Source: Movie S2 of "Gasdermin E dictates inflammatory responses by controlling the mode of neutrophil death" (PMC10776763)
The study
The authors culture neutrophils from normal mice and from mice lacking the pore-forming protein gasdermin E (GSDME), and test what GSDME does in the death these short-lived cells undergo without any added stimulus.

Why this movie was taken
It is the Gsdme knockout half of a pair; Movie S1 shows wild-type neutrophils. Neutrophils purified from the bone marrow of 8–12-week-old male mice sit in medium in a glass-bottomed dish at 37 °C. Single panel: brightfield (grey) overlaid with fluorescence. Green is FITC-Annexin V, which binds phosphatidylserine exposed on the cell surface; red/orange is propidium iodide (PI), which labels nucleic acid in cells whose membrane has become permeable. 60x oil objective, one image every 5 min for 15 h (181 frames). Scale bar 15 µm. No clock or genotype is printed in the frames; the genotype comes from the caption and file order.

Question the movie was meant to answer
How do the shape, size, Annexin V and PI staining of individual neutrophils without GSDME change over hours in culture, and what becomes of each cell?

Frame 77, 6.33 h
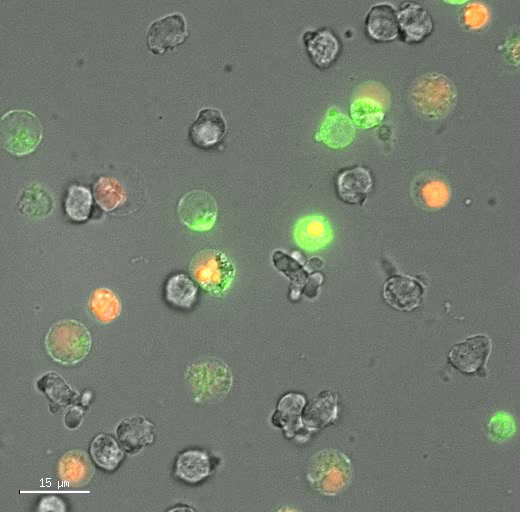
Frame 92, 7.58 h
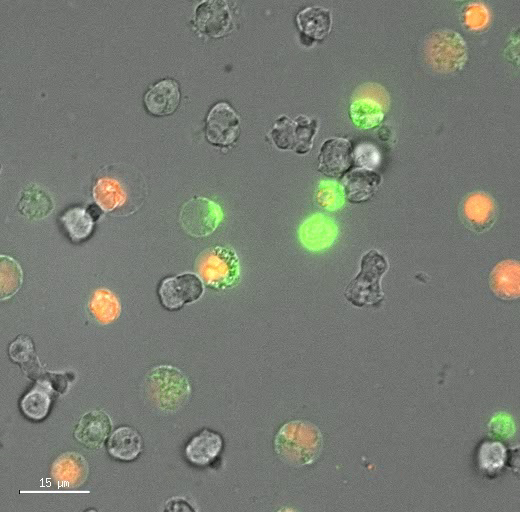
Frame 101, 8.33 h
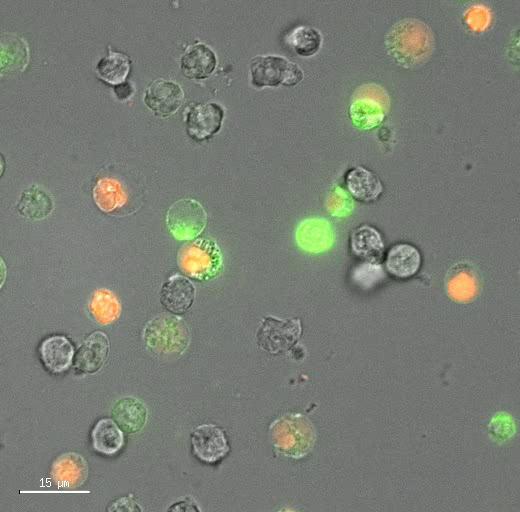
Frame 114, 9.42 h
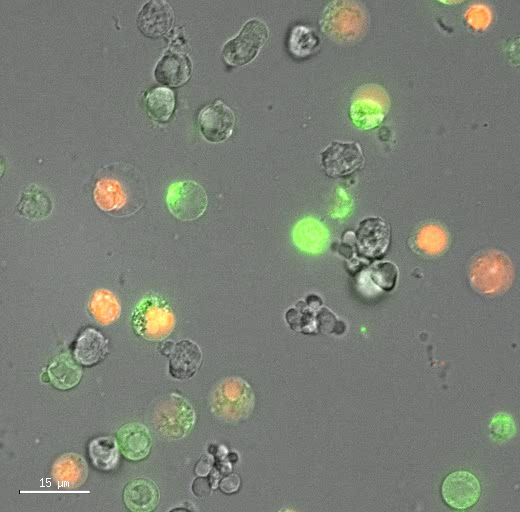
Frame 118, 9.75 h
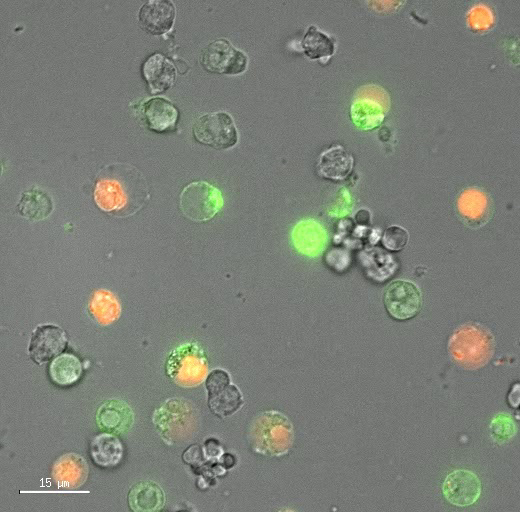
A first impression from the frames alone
PI-positive cells stay almost free of Annexin V for hours after membrane failure. Seen: the unlabelled balloon admits PI at about 6.08 h and its pale membrane outline remains at 15 h with no obvious Annexin V rim. The small cell permeable since 2.08 h and the large PI-filled sphere also show little or none. Established: Annexin V is about 36 kDa, far larger than PI, and normally reaches inner-leaflet phosphatidylserine once a membrane is widely torn. Inference: these membranes may pass PI but exclude proteins for hours, may have lost phosphatidylserine, or may be too thin or out of focus for the rim to show. A size-limited leak in cells lacking GSDME would be a distinct lytic state.

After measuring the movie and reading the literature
Some leaky dead neutrophils never stain for phosphatidylserine
Two of the three dead neutrophils pointed out let a small DNA dye in and then show no measurable surface-death stain for hours, but one of them is already pictured in the paper, a similar cell occurs in the companion movie, and the cause cannot be told from the overlay.

The tests that would decide the cause cannot be run: there are no raw channels, no size-graded probe and no second lipid probe. What follows concerns only whether the cells look as described.

Apoptotic neutrophils usually display phosphatidylserine before they leak. The first reader named three leaky cells said to stay almost free of Annexin V. Two of three hold up. The pale cell balloons at frames 71-72 and takes up PI from frame 74, with no green beforehand; its rim stays at background to 15 h. The large PI-filled sphere has no green excess, but it arrived already stained, so its earlier history is unknown. The small cell is weakly green at onset and fades.

'Negative' has a floor. Synthetic rims of 20-40 units survive recompression; 5 is lost and 10 is marginal. The ghost body also retains 2-4 units of green excess. Dim Annexin-only cells at 25-28 units lie clearly above this.

The state is not shown to belong to the knockout. In Movie S1 one PI-positive cell was followed for about 11 h without measurable ring Annexin V. Flow plots contain this class in both genotypes, at 0.27-5.7%. Those low fractions warn that it is rare, or lost in handling.

There is a genotype problem. The ghost appears, by eye, to be the cell in the first lytic row of Fig. 1b. The text describes swelling as wild type and nearly abolished in knockout, yet the movie is captioned knockout. At frame 180, median PI-object area is 1182 pixels in S2 (14 objects) and 198 in S1 (19 objects), with matching scale bars and similar starting cell size. This is the reverse of what the captions predict. Exchanged labels are my inference; with one movie per genotype, other mistakes or an odd field remain possible. Arguments that begin 'in cells lacking GSDME' are unsafe here.

The likeliest reading is ordinary: abrupt lysis without prior phosphatidylserine exposure, leaving remnants with too little Annexin V to see. The nearest other paper I opened, on macrophage pyroptosis (PMC6294780), finds Annexin V 3-12 minutes before PI. What remains different is one fully followed neutrophil that reverses this expectation and stays unstained for about 9 h. That cell is already in print, unremarked. A size-limited leak and loss of phosphatidylserine remain possible but untested.

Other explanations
1. Display limit alone: a weak rim is present but invisible (about 20%). For: 5-10 unit rims vanish; the small cell is dim-positive. Against: sphere body and ring have no excess; dim cells at 25-28 are easily measured.
2. Size-limited leak that passes PI but excludes Annexin V for hours (about 8%). For: almost no green inside. Against: abrupt contrast loss suggests cytosol loss; not special to one movie. Untested: no size probe.
3. Phosphatidylserine lost, oxidised or covered (about 5%). Untested.
4. Depleted Annexin V (about 2%). Against: new green cells appear throughout.
Focus is an unlikely main cause: the ghost outline is sharp late.

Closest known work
PMC10776763 (opened, source): shows this cell and plots the AV-PI+ quadrant; does not comment on missing Annexin V in the passages read.
Nearest other paper opened, PMC6294780: live Annexin V-FITC/PI imaging of macrophage pyroptosis; Annexin V precedes PI by about 9-12 or 3 min. Left as different: one neutrophil here takes up PI with no measurable Annexin V before or for about 9 h after.
PMC8860816 (opened): neutrophil Annexin V/PI flow; lists three populations, none AV-PI+.
PMC12111745 (not opened, abstract): calls AV-PI+ cells necrotic; other cells, flow.
PMC2653547 (not opened): Annexin V binding depends on membrane potential; depolarisation increases it.
PMC12547243 (not opened): review of gasdermin pores and NINJ1 rupture.

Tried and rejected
All three named cells equally negative: rejected, small cell is dim-positive. Depleted reagent: rejected. Repeated frames: none. Different magnification as the cause of larger PI objects in S2: rejected at the most sensitive threshold (42.1 vs 43.6 px); stricter thresholds detect fewer cells and give smaller S2 values (36.3 vs 41.4; 32.7 vs 40.7), which still cannot make S2 objects look larger (a check failed with a script error). Special to the knockout: not supported. Complete absence of Annexin V: not provable. Matching Fig. 1b apoptosis rows to Movie S2: suggestive only, not used.

